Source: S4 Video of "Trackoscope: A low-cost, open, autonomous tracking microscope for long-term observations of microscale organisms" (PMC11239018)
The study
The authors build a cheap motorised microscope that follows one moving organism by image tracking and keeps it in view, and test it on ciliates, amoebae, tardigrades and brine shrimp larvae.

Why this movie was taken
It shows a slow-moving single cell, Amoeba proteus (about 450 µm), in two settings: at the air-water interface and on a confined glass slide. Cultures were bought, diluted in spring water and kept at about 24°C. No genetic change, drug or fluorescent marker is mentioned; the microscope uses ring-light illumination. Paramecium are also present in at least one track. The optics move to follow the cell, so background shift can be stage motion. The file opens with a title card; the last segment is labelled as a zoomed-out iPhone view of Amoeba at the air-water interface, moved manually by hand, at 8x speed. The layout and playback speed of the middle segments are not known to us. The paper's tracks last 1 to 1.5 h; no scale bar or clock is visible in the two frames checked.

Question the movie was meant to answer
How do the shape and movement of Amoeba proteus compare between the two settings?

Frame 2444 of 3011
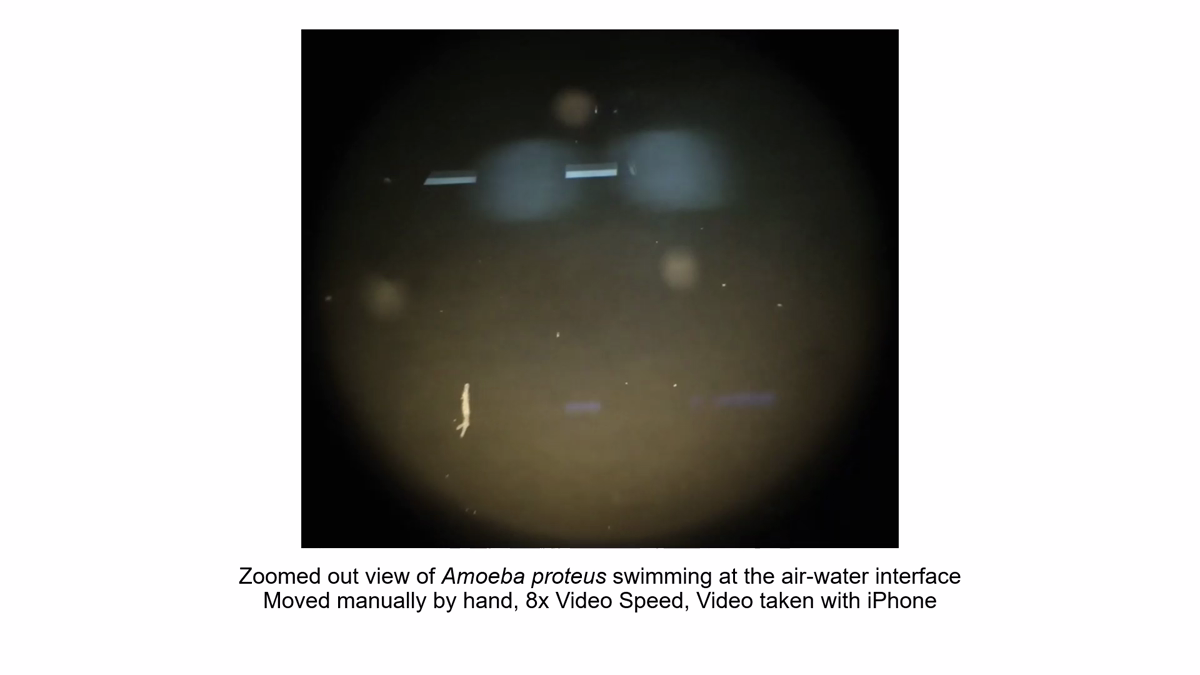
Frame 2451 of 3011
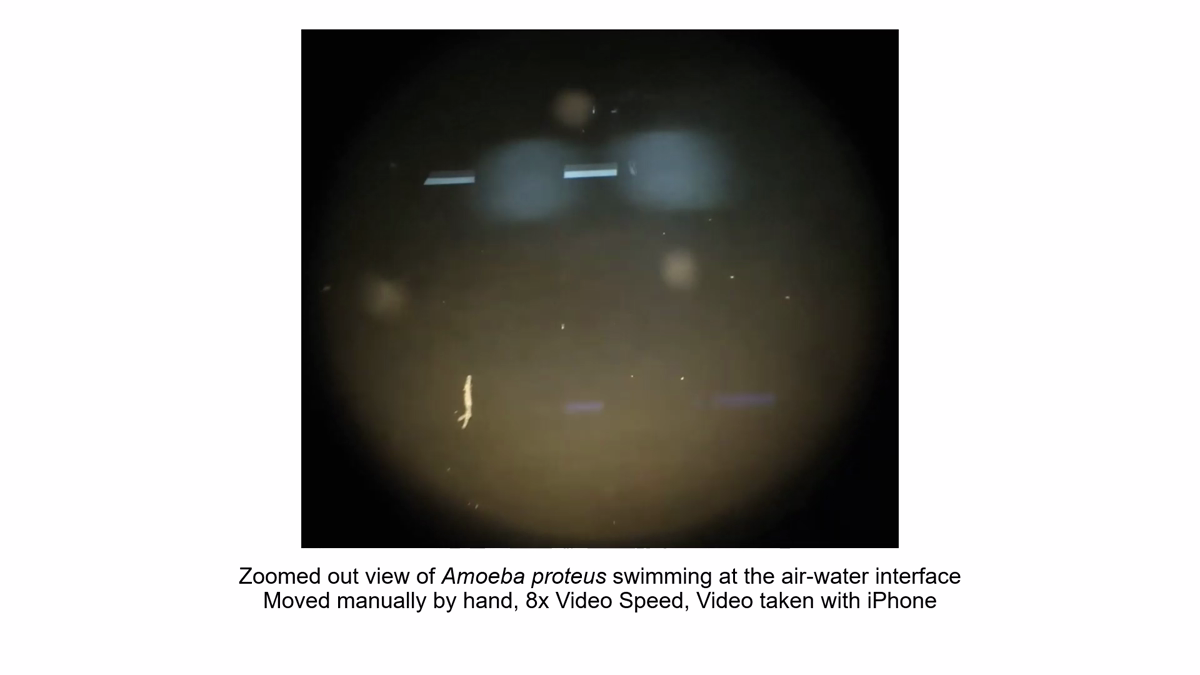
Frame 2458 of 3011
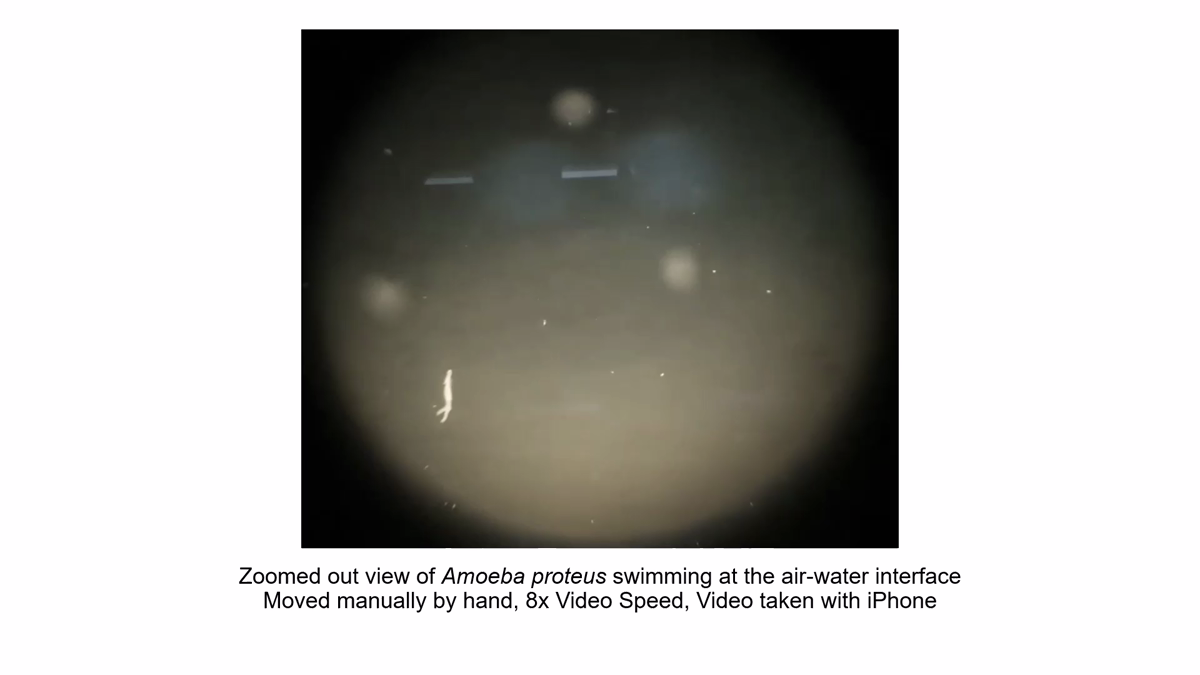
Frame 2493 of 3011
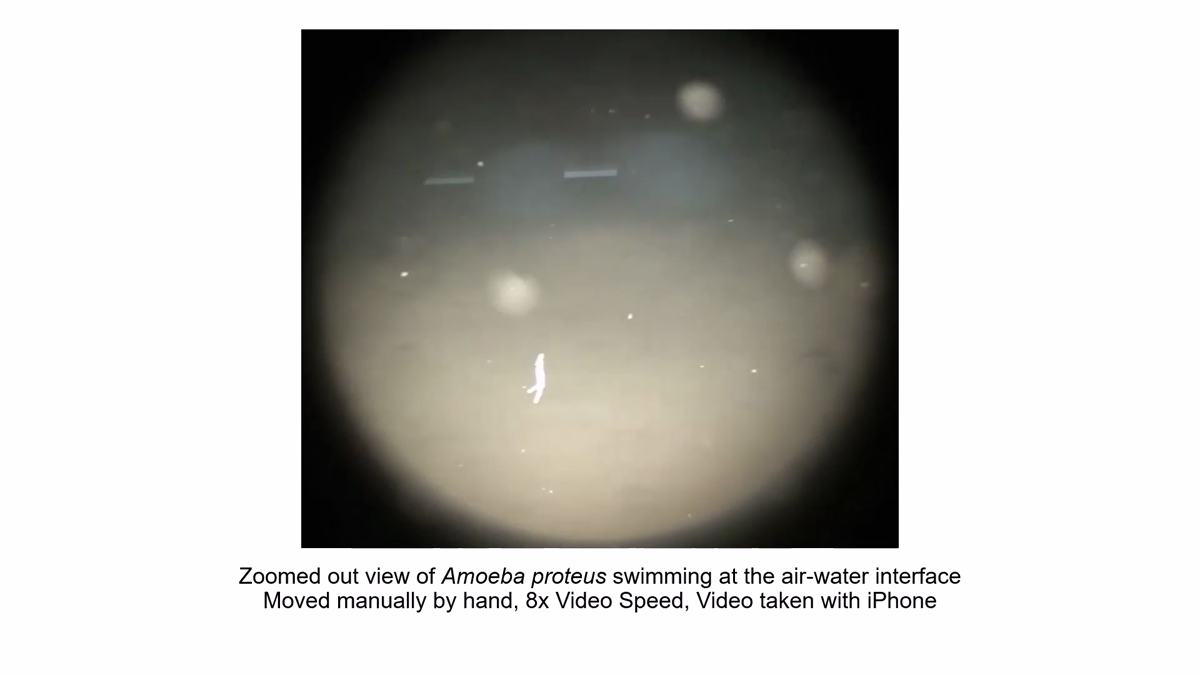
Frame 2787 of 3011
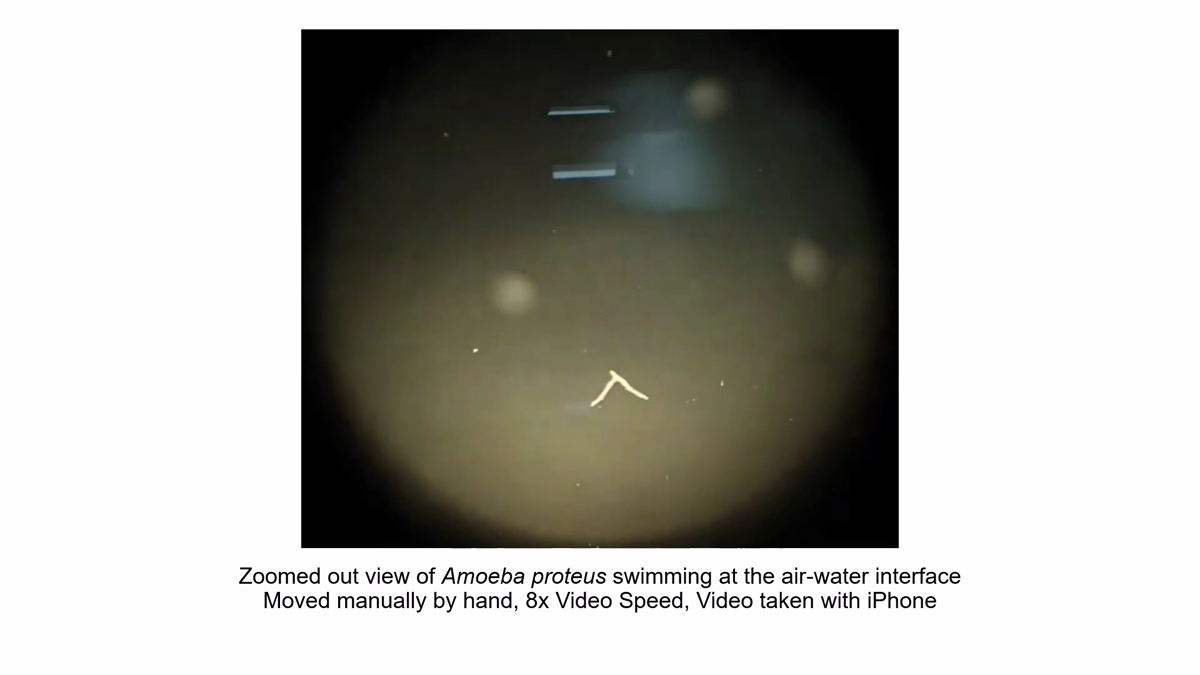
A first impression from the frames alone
A drifting amoeba empties its old body into two near-equal fronts and ends with no visible rear. Seen: one end forks, both prongs lengthen and the trunk shrinks to a stub (2493, 2581, 2667, 2753, 2787), then to a barely visible nub (3011). The cell is then two long, thin arms joined at a corner. Both arms persist for about 2.5 min (8x, assuming 30 frames per second) with no clear winner, although the arched arm may gain slightly late on. Established: competing pseudopods in A. proteus usually resolve into one dominant stream fed by a contracting uroid. Inference: without grip, the usual winner-take-all step may be slowed because neither front pulls the body after it. Once the trunk is consumed, either prong could only grow by draining the other, so one front would have to become a tail. That would be a turning route in which a front reverses into a rear. The movie stops before this is decided.

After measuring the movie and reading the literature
Floating amoeba splits into two near-equal arms
One amoeba floating at the water surface forked at its front and, over about two and a half minutes, emptied its old body into two arms of nearly equal length, and the clip ends just as one arm begins to outgrow the other.

Limits first: this is one event in one cell. Flow inside the arms cannot be seen, there is no side view, and the movie stops before a front becomes a rear, so the proposed turning route is untested. The one cause that could be compared, lack of grip, found no support.

Amoeba proteus moves by squeezing cytoplasm from a contracting rear into advancing fronts. Here the front splits almost evenly. Both prongs grow from under 10 px to 45 and 42 px while the trunk falls from about 42 px to under 3; the intact body was 52-54 px. The split starts unequal and evens out: median shorter-to-longer ratio 0.73, 0.84, 0.90, 0.94, 0.98, then 0.95. The trunk's share of projected area falls from 0.46 to 0.13 while total area changes about 5% (2497-2790), which argues against a trunk merely tilting away. Outside that window total area is not constant, partly because exposure jumps.

The same cell's history shows which end is the front. A side prong born near the lower end was left behind toward the upper end (0.83 to 0.33 of body length), so the lower end, which later forks, leads. That prong's passage, about 0.45 px/s, matches the trunk's first shortening rate, about 0.41, though the trunk later slows to 0.2-0.3. Emptying the trunk looks like ordinary turnover fed into two outlets.

Fronts need not visibly drain each other: both lengthened with the trunk a stub (2861-2935). The first reader's suspicion that the arched arm gains late is right: over the last 20 s it grew 0.184±0.015 px/s while the other stood still.

Does floating slow the choice? Of four floating events, two resolved within about 80 s, one side prong lasted about 140 s and the target was undecided at 159 s. Three events on the slide lasted about 90, 150 and 180 s. These overlap. In one slide sequence a large arm ended as a shrinking appendage at the rear, the ending the first reader predicted, but in an attached cell and from a less equal fork.

Specks drift past the cell, so propulsion cannot be judged and flow may have helped open the fork.

The source paper does not describe the event and calls swimming pseudopods short and occasional. The nearest opened paper models competing split pseudopods with a later winner in Dictyostelium; protrusions carried rearward in suspended cells are also known. What is left as new is one measured, unusually equal fork in a floating A. proteus.

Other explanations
A. Trunk tilting out of plane at constant length (about 5%). For: one view only, and total area is not constant across the whole event. Against: trunk share of area falls 0.46 to 0.13 over 2497-2790 while the total changes about 5%; tilting would not enlarge the arms.

B. One prong is already a retracting tail before the trunk goes (about 7%). For: streaming is unresolved; the left arm stalls at the end. Against: both arms lengthen over 2861-2935 (0.07 and 0.11 px/s), when the trunk is about 4 px. A stall only after 2935 fits a later decision.

C. Lack of grip slows winner-take-all (about 12%; may coexist). For: these arms are more equal (0.90 or above once the trunk is short) than those of the one traced slide sequence (0.24-0.71), and two of four floating events were undecided at clip end. Against: two floating events resolved within about 80 s, and gripping prongs lasted 90-180 s.

D. Food or debris cue holding the left prong (10%; may coexist). For: a speck lies 6-10 px from the left tip throughout and near the earlier failed prong. Against: it may be stuck to the cell, and explains neither the right arm nor the equality.

E. Passive flow opens the fork. Specks drift past the cell toward the forked end, before and during the fork, and relative to them trunk, junction and left tip all move trunk-ward. Rotation of an arm by flow is not excluded, but flow would not move mass from trunk to arms.

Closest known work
Nearest opened: PMC12088397 (passages), a model of split pseudopods competing for a finite pool until one wins, for Dictyostelium chemotaxis. Same: fork, shared resource, later winner. Differs: actin model of a small adherent cell; no body emptied into two arms.

PMC3212573 (passages): suspended Dictyostelium extends pseudopods that become side bumps travelling to the rear. Same: unattached cell, protrusions carried rearward, as the earlier prong here. Differs: no persistent equal fork.

PMC9986612 (passages): A. proteus moves by pressure from cortical contraction, with posterior contraction. Supplies the mechanism; no match for branch, bifurc or split.

PMC2668753, PMC7465517, PMC7425996: search abstracts only, not opened.

Left as new: one measured example in floating A. proteus of a fork that becomes more equal as the trunk is used up. I found no openly licensed paper measuring fork duration in floating A. proteus (searches), but the older A. proteus literature is mostly outside this search.

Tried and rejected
Speck reference frame: specks drift past the cell toward the forked end at about 0.4-1 px/s before and during the fork, so cell displacement cannot be separated from water flow; no claim about propulsion is made, and no advance in the prong direction is shown.

Skeletons before 2353 locked onto lens spots and were not used. Absolute areas after 2797 were not used because exposure changes.

"Either prong can only grow by draining the other": both lengthened with the trunk at about 4 px (2861-2935) and neither clearly shortened later, so draining is not shown. Thinning as the source cannot be separated from exposure, and slow draining with the left arm at constant length is not excluded.

My first statement that the floating cell drops forks faster was too strong: a recount found a floating side prong lasting about 140 s.

A check uses eye-picked endpoints and the lower arm changes identity between 643 and 655; only 655-715 is used for that arm.

